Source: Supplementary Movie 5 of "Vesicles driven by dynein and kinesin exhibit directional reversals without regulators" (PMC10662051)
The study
The authors rebuild vesicle transport from purified parts, without cells. They attach motors to synthetic lipid vesicles (about 130 nm across) and film them by TIRF microscopy on microtubules fixed to glass. The motors are DDB (human dynein and dynactin plus truncated mouse BICD2), which walks to the minus end, and human KIF16B (kinesin-3), which walks to the plus end.

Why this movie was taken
It is the two-motor case; companion movies show vesicles with DDB only or KIF16B only. Vesicles (orange, fluorescent lipid) were incubated with both motors; for the matching figure, 38 nM DDB and 25 nM KIF16B, probably the same here. Microtubules (cyan, rhodamine pig tubulin) are polarity-marked: the brighter segment, on the left, is the minus end. TetraSpeck beads were also in the chamber as position markers, but the frames do not label them. One panel; the printed clock runs from 0 to 100 s over 250 frames (about 0.4 s per frame); playback is 6x real time. Scale bar 5 µm.

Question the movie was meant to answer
How, if at all, do vesicles carrying both motor types move along a microtubule, and in which direction?

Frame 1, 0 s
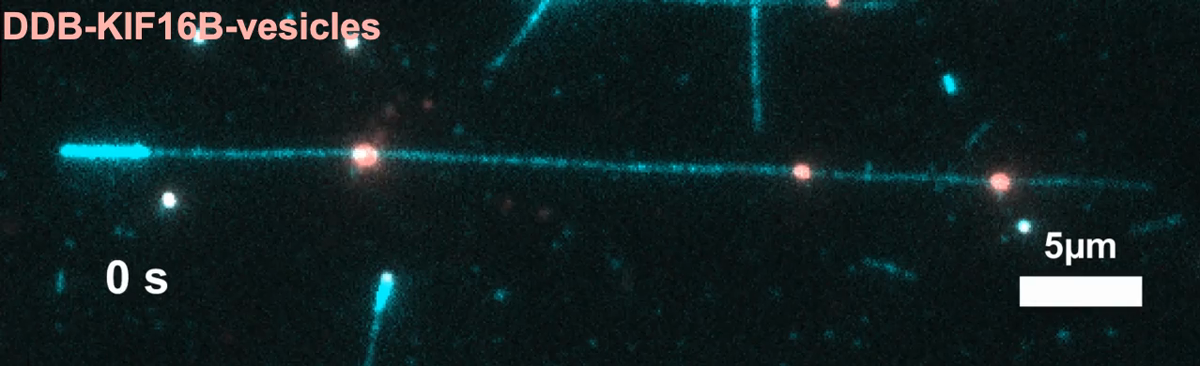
This is vesicle transport stripped to its essentials: lipid vesicles, two opposing motors and a fixed microtubule track. Each motor steps along tubulin's polar lattice by hydrolysing ATP. From other work, dynein becomes highly processive when BICD2 joins it to dynactin, and then walks toward the minus end, while KIF16B, an endosomal kinesin-3, walks toward the plus end. Because one fluid membrane can carry several copies of both, the motors may oppose each other through their shared cargo. The experiment asks whether the vesicle then stalls, is won by one team, or switches direction as motors bind and detach.

At 0 s, three vesicles sit on a microtubule about 45 µm long, roughly 12, 30 and 38 µm from the minus end marked by the bright tubulin segment, so each has track available both ways. Their alignment with the lattice suggests motor-mediated attachment, though the motors themselves are invisible and the number engaged is unknown. The vesicle nearest the minus end is brightest, perhaps because it is larger or a cluster. Fainter lipid spots off the track are probably vesicles that are unbound or out of focus, and the compact spots bright in both channels are probably TetraSpeck beads. One frame cannot separate moving, stalled and stuck vesicles.

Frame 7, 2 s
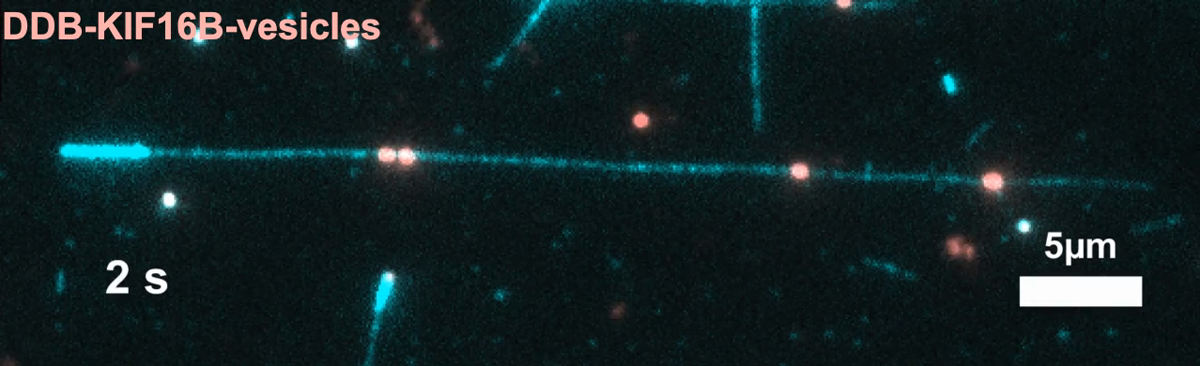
Kinesin is winning on one pair of vesicles while the other two track-bound vesicles hardly move. The bright spot nearest the minus end resolves into two vesicles moving toward the plus end. The leader covers about 1.5 µm at roughly 0.6 µm/s and the follower moves more slowly, opening a gap of about 0.8 µm. That favours two overlapping vesicles over the single large one I considered earlier. KIF16B must be providing the net drive, and the speed difference could reflect different numbers of engaged motors or drag from bound DDB.

The vesicle nearest the plus end holds still for most of the interval, shifts about 0.25 µm toward the minus end between two frames, then holds still again. A brief DDB pull would do this, but so would slack being taken up in its attachment, and one small step does not show that DDB has won. The middle vesicle barely moves, so its motors may be balanced, or it may be stuck.

A vesicle that lands away from this track stays put, probably adhering to the glass.

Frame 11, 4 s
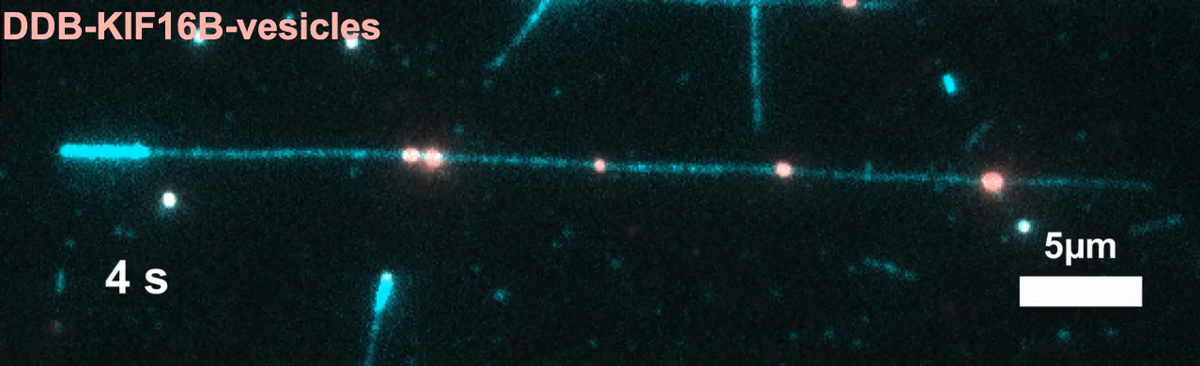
The vesicles are switching between pausing and running, as expected if the engaged motors on each one keep changing. The middle vesicle holds nearly still, then jumps about 0.6 µm toward the minus end in the last 0.4 s. It was therefore not permanently stuck. DDB has probably taken over as KIF16B let go, although a sudden release of strain could contribute to so fast a step.

The pair nearest the minus end keeps going plus-ward, each gaining about 1 µm, but unevenly. The leader first slows while the follower closes in, then the follower slows and the leader pulls away. They approach without joining, so each probably has its own changing motor balance.

A dimmer, perhaps smaller vesicle lands between them and the middle vesicle and moves about 0.3 µm plus-ward within a frame, suggesting KIF16B engaged quickly.

The vesicle nearest the plus end does not move, so its earlier shift has not become a run. The off-track vesicle disappears, so its attachment to the glass was probably transient.

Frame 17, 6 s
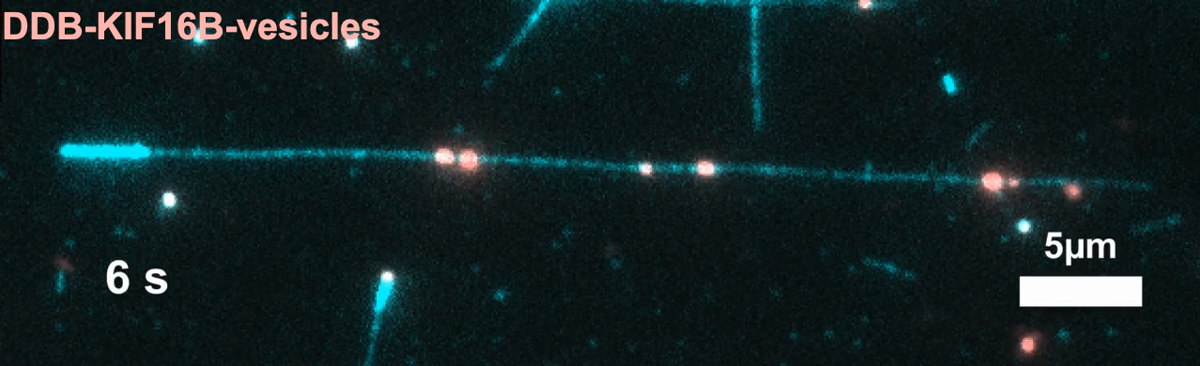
DDB has now clearly won on the middle vesicle, which runs about 3.2 µm toward the minus end without stopping, averaging roughly 1.3 µm/s. Its earlier jump was therefore the start of a motor-driven run, which weakens the strain-release idea. A run this long and fast suggests that KIF16B is detached or offers little resistance, though the motors cannot be seen.

KIF16B meanwhile carries the dimmer vesicle about 1.9 µm plus-ward. The two close from about 7.5 to 2.4 µm apart on the same lattice, so each vesicle's own engaged motors must set its direction, not the track.

The pair nearest the minus end advances about 1.4 µm with its spacing little changed. At roughly 0.6 µm/s it is slower than the dimmer vesicle, perhaps because bound DDB adds drag.

The vesicle nearest the plus end stays put, locked in balance or stuck. A small spot emerges on its plus-end side and shifts outward, probably a newly landed vesicle starting a KIF16B run.

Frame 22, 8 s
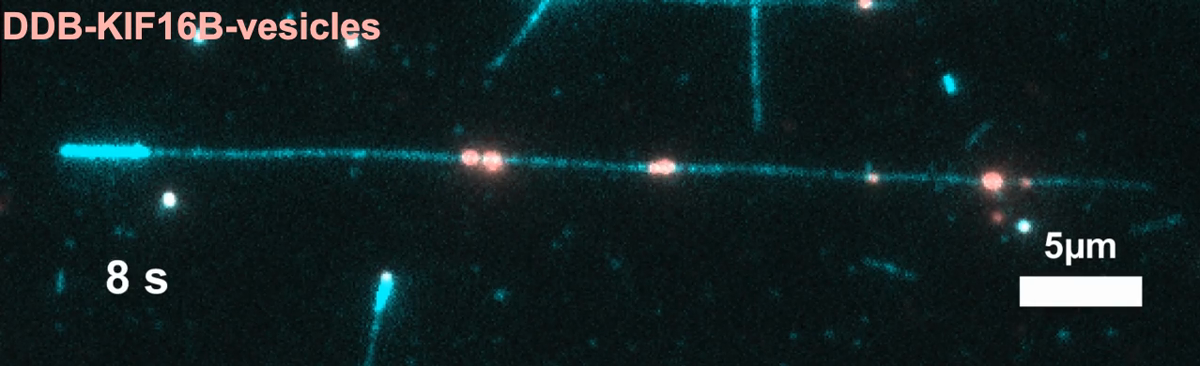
The two oppositely moving vesicles now meet on the same track. DDB carries the middle vesicle a further 1.7 µm or so toward the minus end without a pause, though at about 0.85 µm/s instead of 1.3. KIF16B perhaps adds some resistance.

The dimmer vesicle stops while the other is still over 2 µm away, so contact did not cause its pause. It then jumps about 0.4 µm plus-ward and slips back slightly, as expected if DDB and KIF16B are close to balance or attachment is loose. By 8 s the two overlap. That need not mean fusion or even contact, since they could be passing on different protofilaments.

The pair nearest the minus end gains about 1 µm plus-ward, its gap fluctuating without steadily widening; a tether between them is possible. Farther along, a small vesicle lands and runs plus-ward at about 0.7 µm/s, probably on KIF16B.

The bright vesicle nearest the plus end still does not move. Its small neighbour gains about 0.5 µm, then stops, so no sustained run has followed.

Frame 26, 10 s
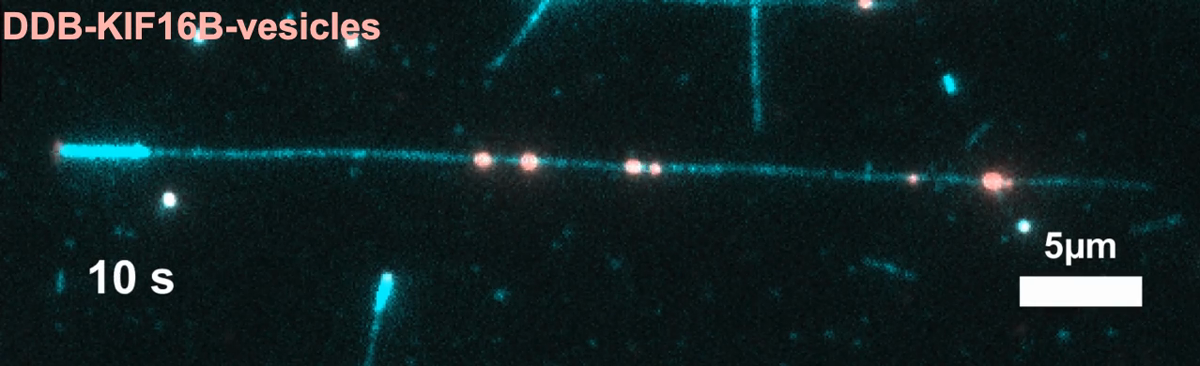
The two vesicles that met are passing each other without joining. DDB carries the brighter one about 1.4 µm farther toward the minus end at roughly 0.85 µm/s, unchanged from its approach, while the dimmer one stays almost where it was. They overlap briefly, then separate on opposite sides, so neither fusion nor a lasting block occurred. Separate protofilaments would allow this.

KIF16B now drives the leader of the minus-end pair at about 0.9 µm/s, while the follower gains only about 0.5 µm. Their gap doubles to nearly 2 µm, weakening the tether idea. Perhaps the leader lost opposing DDB.

The small plus-ward runner covers about 1.7 µm without pausing. Another small vesicle lands, moves about 0.3 µm plus-ward and is gone two frames later, probably by detaching.

Beside the stationary bright vesicle, the small neighbour drifts about 0.7 µm back toward the minus end. Having earlier moved plus-ward, it may have switched from KIF16B to DDB, though loose diffusion is possible.

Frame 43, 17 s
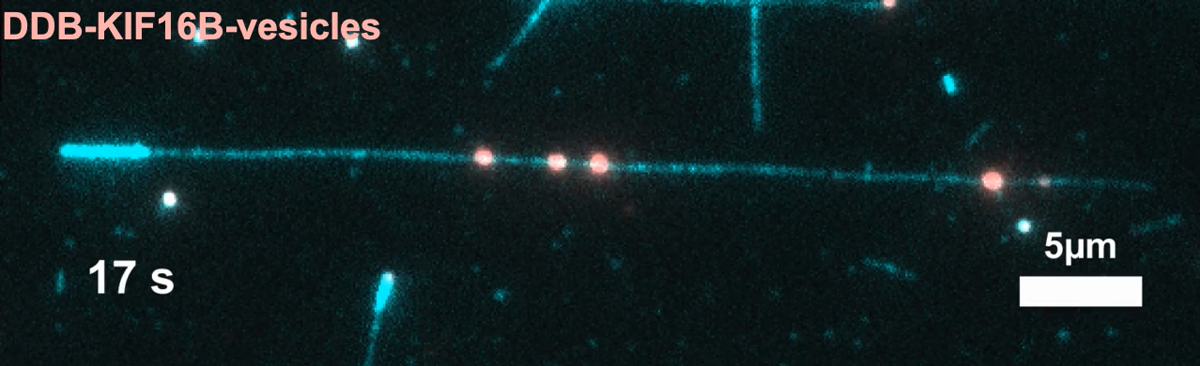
DDB keeps its hold on the middle vesicle, carrying it about 6 µm toward the minus end at roughly 0.9 µm/s, past both members of the plus-directed pair. It overlaps the leader near 13 s and the follower near 15 s, separating each time. Matching speeds before and after favour passing over collision-induced reversals, though identities during overlap are inferred. One team can therefore dominate for many seconds, and oncoming cargo does not force a switch.

A small vesicle lands on the track ahead of this runner at about 15 s and creeps plus-ward. By 17 s the runner is passing over it, a third encounter without a halt.

KIF16B drives the pair less evenly. The leader gains about 2.9 µm, with a short stop near 12 s and a lasting one from about 14.5 s, while the follower speeds up from about 0.3 to 0.5 µm/s. The leader's lasting stop comes over a second after its encounter, so bound DDB is a more likely brake than blockage.

The dimmer vesicle and the small plus-ward runner disappear, probably by detaching. The bright vesicle nearest the plus end remains fixed, while a small one, perhaps its earlier neighbour, emerges beside it and moves about 1 µm plus-ward.

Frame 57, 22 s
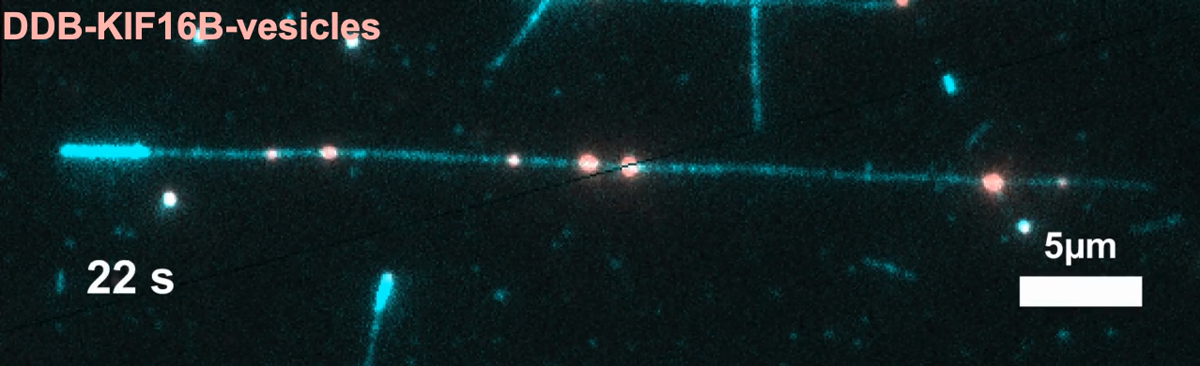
DDB is still winning on the middle vesicle, which runs another 6.4 µm or so toward the minus end without a pause. It averages about 1.15 µm/s, up from 0.9, perhaps because an opposing KIF16B let go. The small vesicle it has just passed separates on its plus-end side and creeps about 1.1 µm plus-ward at roughly 0.2 µm/s, as expected if bound DDB resists KIF16B.

Another small vesicle separates from the front of the runner near 21.5 s and races ahead, covering about 2.7 µm in 0.8 s. Its two steps are nearly equal and both minus-ward, so a DDB run at over 3 µm/s fits better than diffusion. It may have landed there or been carried along unseen.

KIF16B carries the pair's follower into the stalled leader by about 18.5 s. They overlap for about 2 s, then one stays near the meeting point while the other moves plus-ward. The brighter vesicle is ahead both before and after, which favours a stopped follower and a restarted leader over overtaking, though the difference is small.

Near the plus end, the bright vesicle stays fixed, while its small neighbour pauses until a late 0.7 µm plus-ward move.

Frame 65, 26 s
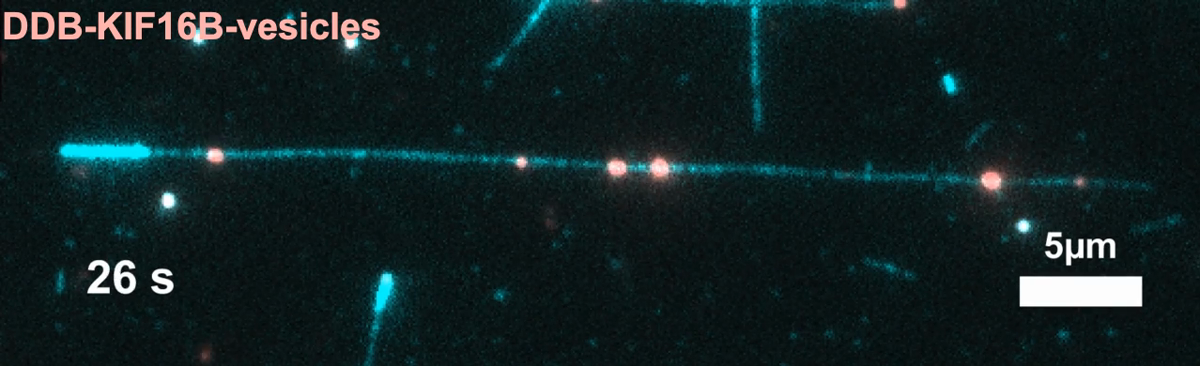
DDB still dominates the lead minus-end runner, which covers another 4.7 µm or so without reversing. It averages about 1.5 µm/s, up from 1.15, so whatever drag it carried has eased further. By 26 s it is under 3 µm from the bright minus-end segment.

The small vesicle ahead of it runs a further 2.4 µm minus-ward in 0.8 s and then vanishes before reaching that segment, probably by detaching. Its steps are again nearly equal, about 1.2 µm per frame and always minus-ward, which random diffusion would not give. DDB pulling a small vesicle with little or no KIF16B resistance is the likelier reading, although 3 µm/s is unusually fast.

KIF16B has restarted the vesicle that stayed at the meeting point. Both members of the bright pair now advance about 1.1 µm plus-ward, at only 0.35 µm/s, little more than half their early speed. More bound DDB pulling against KIF16B would explain this. Their gap stays near 1.8 µm, but the earlier encounter argues against a fixed tether. The small vesicle behind them slows to a crawl, gaining 0.3 µm.

Near the plus end, the small neighbour gains about 0.7 µm, then stops short of the tip, while the bright vesicle remains fixed.

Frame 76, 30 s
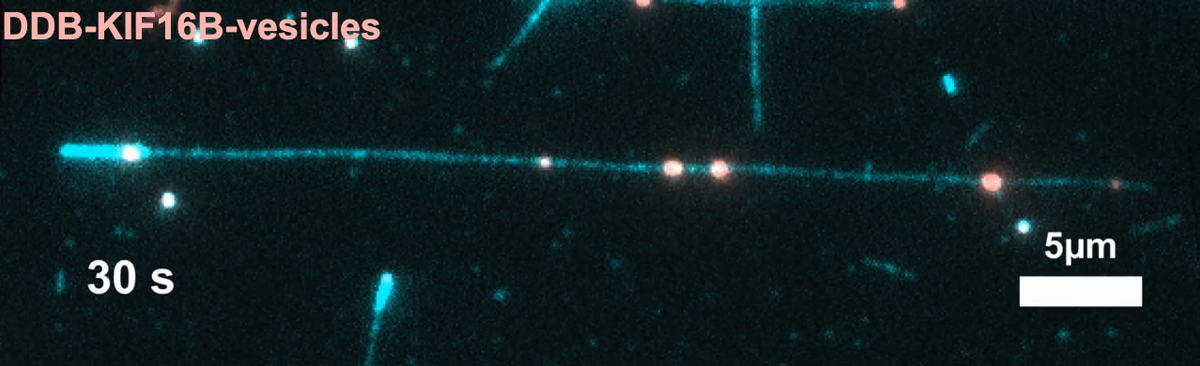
DDB carries the lead runner onto the minus-end segment, ending a journey that has now crossed most of this vesicle's available track. It covers about 3.5 µm at roughly 0.8 µm/s, slows briefly near the segment's edge, then resumes and lies nearly 3 µm from the tip. The denser rhodamine labelling therefore does not stop DDB, though the slowing could equally reflect passing KIF16B resistance.

KIF16B regains ground on the bright pair, which averages about 0.55 µm/s, half as fast again as in the last few seconds. The follower first narrows the gap to about 1.2 µm while the leader lags; the leader then accelerates to about 0.8 µm/s and the gap reopens to 1.9 µm. Such separate changes suggest that the motor balance shifts on each vesicle, probably as opposing DDB detaches and rebinds. The small vesicle behind creeps on at about 0.25 µm/s.

Near the plus end, the small vesicle's stop proves only a pause: it advances about 1.5 µm in bursts, while the bright one stays fixed.

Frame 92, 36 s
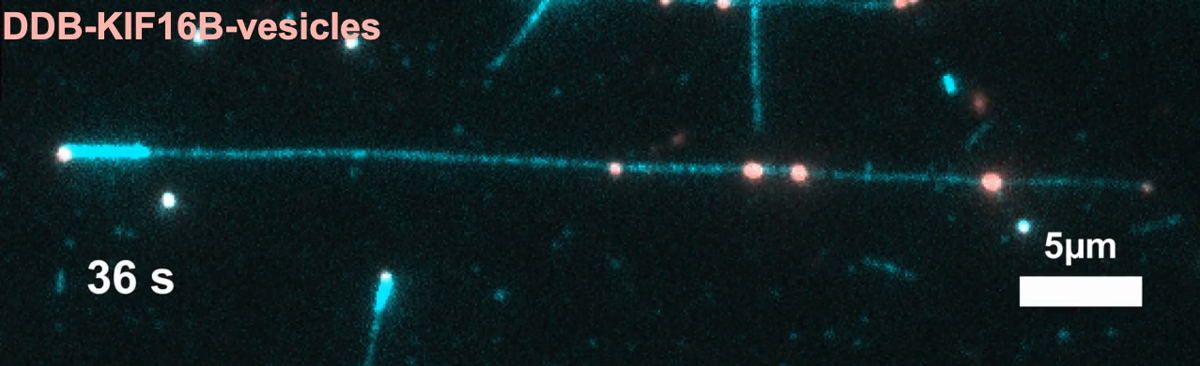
DDB and KIF16B have each now delivered a vesicle to the end of the track. DDB carries the lead minus-end runner another 2.6 µm, at about 0.9 µm/s, to the tip near 33 s. At almost the same time, KIF16B brings the small vesicle nearest the plus end about 1.3 µm to the opposite tip, after a brief pause. Both then stay for about 3 s, neither detaching nor reversing. Running out of lattice therefore does not immediately release the cargo or hand it to the opposing team. Motors still bound near the tip probably hold each vesicle, though sticking to the glass is possible.

KIF16B also gains ground between them. The creeping small vesicle comes to a near halt for about 2 s, then from 33 s runs 2.2 µm plus-ward at roughly 0.7 µm/s. Its slow creep thus passes through a full stop before the run, as expected if a bound DDB first held it and then let go. The bright pair advances about 3.3 µm, slowly at first and then faster, its gap fluctuating between about 1.6 and 2 µm. The large bright vesicle remains fixed.

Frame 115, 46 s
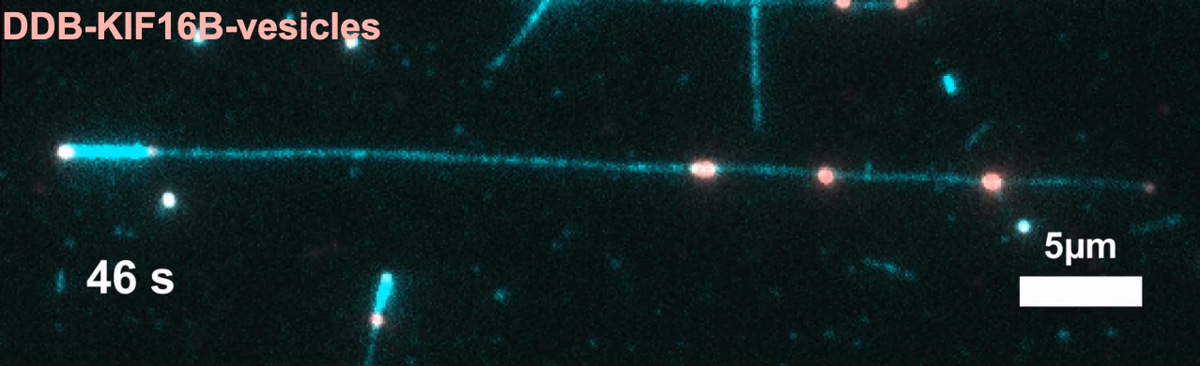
DDB now takes over a vesicle that KIF16B had been carrying, giving the clearest reversal so far. The bright pair's follower advances about 0.9 µm plus-ward by 38 s, stalls for over 4 s, then runs about 3 µm back from 42 s at roughly 1 µm/s. A balanced tug-of-war would give such a pause. So would a bound DDB that is static until it starts stepping: in DDB-kinesin pairs, pauses were traced to a 'stuck' DDB state that kinesin cannot pull free (PMC9545524). The leader stalls over much the same period about 1.2 µm away, so mutual obstruction is possible, but it stays still as the follower leaves and resumes some 2 s later at about 0.6 µm/s. Their separation, now about 5 µm, further weakens the tether idea.

The small vesicle behind runs about 3 µm plus-ward, then slows sharply after 41 s, before the reversing vesicle reaches it. They overlap by 46 s.

Another small vesicle lands at the edge of the minus-end segment and barely moves. On the short neighbouring microtubule, a newcomer moves toward the bright segment, then partly back, perhaps another change of drive. Both tip-bound vesicles stay for at least 10 s, so arrest there is durable.

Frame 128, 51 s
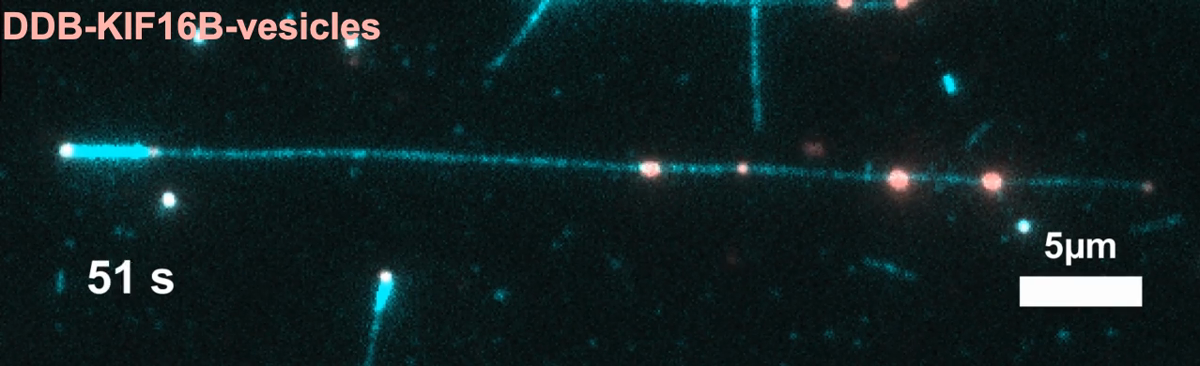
DDB keeps the reversed vesicle and carries it past the small plus-directed one, so this change of direction survives an encounter. They overlap until about 47 s. By 48 s the brighter is on the minus-end side and the dimmer on the plus-end side, about 1.6 µm apart, so they passed without fusing. The brighter one then moves back about 0.5 µm plus-ward within a second, returns, and waits. That small detour fits KIF16B pulling briefly against DDB, or a vesicle rocking on a loose attachment, and it comes after separation, so blockage is unlikely. At the end it jumps 0.9 µm minus-ward in a single frame, over 2 µm/s, as DDB takes hold again. The dimmer one resumes plus-ward at about 0.5 µm/s.

KIF16B carries the pair's former leader another 3 µm plus-ward at about 0.6 µm/s, to within 4 µm of the fixed bright vesicle.

On the short neighbouring microtubule, the vesicle that had backed away runs about 1.7 µm to the bright tip by 47 s and stays there. DDB has probably regained control, and the stop repeats the arrest seen on the long track, where both tip-bound vesicles persist.

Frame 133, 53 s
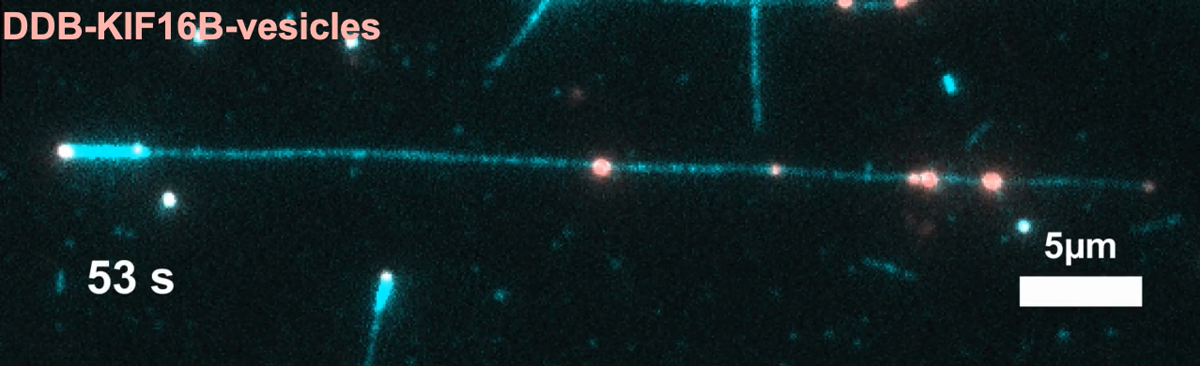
DDB prolongs the run it has just begun on the reversed vesicle, but only as a burst. The vesicle moves about 2 µm minus-ward in 1.6 s, then nearly stops on open lattice. With no visible cargo nearby, the brake must lie in its own motors or the lattice: KIF16B may have re-engaged, or DDB may have fallen into its static state. The vesicle resting at the edge of the minus-end segment also wakes, moving about 0.6 µm minus-ward onto it in a little over a second and stopping again, probably on DDB. It was therefore not permanently stuck.

KIF16B carries the small vesicle steadily plus-ward at about 0.65 µm/s and, after a brief hesitation, the former leader about 1.2 µm. The former leader now shows a smaller companion, first just ahead of it, then about 0.7 µm behind within a single frame. That swap is too fast for ordinary stepping. A loosely tethered vesicle swinging around it, or one leaving as another lands, is likelier. Both then advance together, which favours a tether.

The fixed bright vesicle and the tip-bound vesicles stay put.

